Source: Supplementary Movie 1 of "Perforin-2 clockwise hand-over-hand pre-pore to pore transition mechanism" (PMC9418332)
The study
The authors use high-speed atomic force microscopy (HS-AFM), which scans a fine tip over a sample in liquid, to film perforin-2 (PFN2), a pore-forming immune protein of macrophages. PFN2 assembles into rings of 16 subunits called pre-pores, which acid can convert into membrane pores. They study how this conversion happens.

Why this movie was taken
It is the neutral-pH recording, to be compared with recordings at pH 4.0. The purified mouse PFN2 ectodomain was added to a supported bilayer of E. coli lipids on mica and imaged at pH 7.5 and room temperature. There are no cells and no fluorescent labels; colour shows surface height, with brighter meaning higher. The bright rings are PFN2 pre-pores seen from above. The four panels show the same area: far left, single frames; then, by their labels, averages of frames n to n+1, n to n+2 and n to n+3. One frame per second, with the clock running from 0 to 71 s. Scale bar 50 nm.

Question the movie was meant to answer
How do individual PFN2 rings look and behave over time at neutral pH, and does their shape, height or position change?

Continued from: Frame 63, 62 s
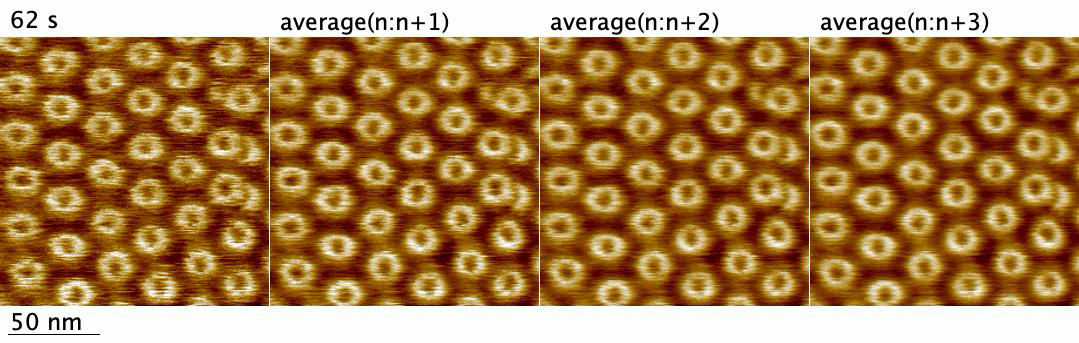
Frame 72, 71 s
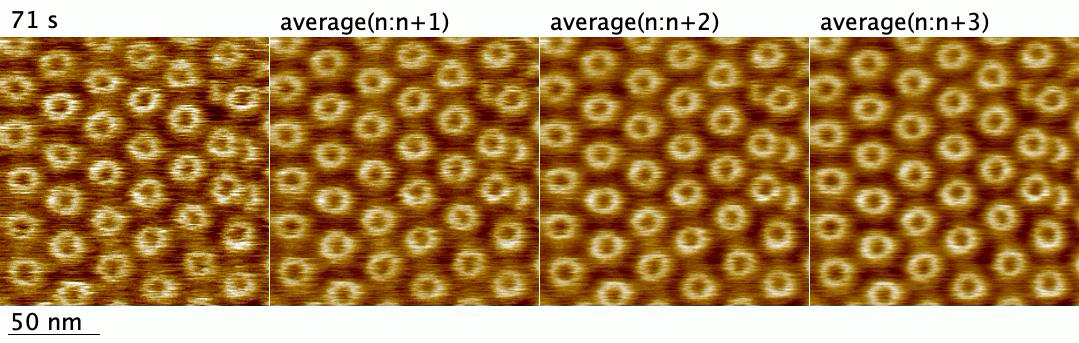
The PFN2 rings end the recording as pre-pores: closed and raised, on the same lattice sites. Between 62 and 71 s the rims stand higher at 65 to 68 s, fade across most of the array at 69 to 70 s and recover only slightly at 71 s. They finish fainter than at the start, but the loss is shared, and no ring has become lastingly taller than the rest, so there is no sign of MACPF insertion. A few lower-row rings are faint and ragged at 71 s but still closed in the average of 68 to 71 s.

Over the whole recording, rings opposite the disordered edge have moved together by about 3 nm while that edge stayed still. The shift grades smoothly across the field along one axis only, so it is probably scan distortion rather than the lattice loosening. The edge arcs also remain; the gap beside the lower one looks clearer at 71 s than at 62 s, but that gap has come and gone before.

About 2,100 ring-seconds without a lasting rise put the average wait for conversion at roughly twelve minutes or more, if rings act independently. This fits a pre-pore held behind a high energy barrier at neutral pH. Crowding may contribute to the immobility and perhaps the stability, so acid's role must come from the pH 4.0 recordings.

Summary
PFN2 arms macrophages against engulfed bacteria. Its 16-subunit pre-pore binds membrane lipid through P2 while the MACPF segments that would form the pore wall stay folded and face away from the membrane. Acid, as in a maturing phagosome, lets the MACPF domain swing round by 180° and insert, which leaves the complex about 4 nm taller [PMC6989145].

Here, at pH 7.5, PFN2 was already assembled at 0 s into closed, raised rings about 25 nm apart in a near-hexagonal array. About 30 rings kept their sites, neighbours and closed rims to 71 s, and none became lastingly taller. Fading at 15, 19, 21, 30, 42, 60 and 70 s was shared across the array or by scan rows, and mostly reversed, so it was probably changing tip contact. Arcs beside a few edge rings persisted without visibly growing or closing. The upper corner pair was intermittently smeared, notably at 19, 42 and 58 s, but never left its place. A patch taller than the rims sat in a ring-free gap at the edge from 48 to 52 s and then left.

About 2,100 ring-seconds without a lasting rise suggest a high energy barrier to insertion, with a mean wait of at least about twelve minutes if rings act independently.

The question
The movie answers clearly for position and overall shape: PFN2 rings stay closed and in place at neutral pH, as the four-frame averages at 0, 18, 35, 47 and 71 s show. The only slow displacement, up to about 3 nm, is graded across the field and is probably scan distortion. For height the answer is nearly as clear. No lattice ring rises lastingly above the others, and rims faint in one frame return, as at 42 to 43 s and 46 to 47 s. Rims do end fainter than they began, but together. Without calibrated heights, small changes could be missed. The movie answers only partly for finer behaviour, because subunits are not clearly resolved, and rotation, fast flexing or brief ring openings could go unseen. It cannot by itself show that pH causes the stability. In the paper's pH 4.0 recording, rings in a similar dense lattice turn into much taller structures, all of the twelve sites followed doing so by about 13 s on its clock, which makes acid the likely trigger.

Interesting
First, PFN2 forms a near-hexagonal lattice whose spacing exceeds the visible rim width. It matches the 24 nm outer width reported for pre-pores [PMC6989145], so the lower parts of neighbours probably touch. Isolated pre-pores slide on bilayers and become still when packed [PMC6753088], so packing probably explains the immobility; it does not prevent conversion, since the dense pH 4.0 lattice converts. I am confident of the lattice, less so of its effect on the rate. Compare acid conversion at lower densities.

Second, short arcs lie beside a few edge rings, opening toward them, for all 71 s. They sit closer to their rings than two whole complexes could lie side by side, so partial assemblies blocked by a neighbour seem likelier than overlapped rings, with moderate to low confidence. Earlier HS-AFM saw incomplete rings gain and lose about two subunits per second [PMC6989145], so a steady length at one frame per second could hide balanced exchange. Faster, sharper AFM would test this, and adding fresh PFN2 would test whether arcs grow.

Third, the upper corner ring is roughly a tenth lower than lattice rings in the same scan rows, its arc lower still, and both smear at times. They may be held more loosely; insertion is unlikely, because it adds height. My confidence is moderate for the local difference, low for its cause. Repeat scans at lower tip force with calibrated height traces would test this.

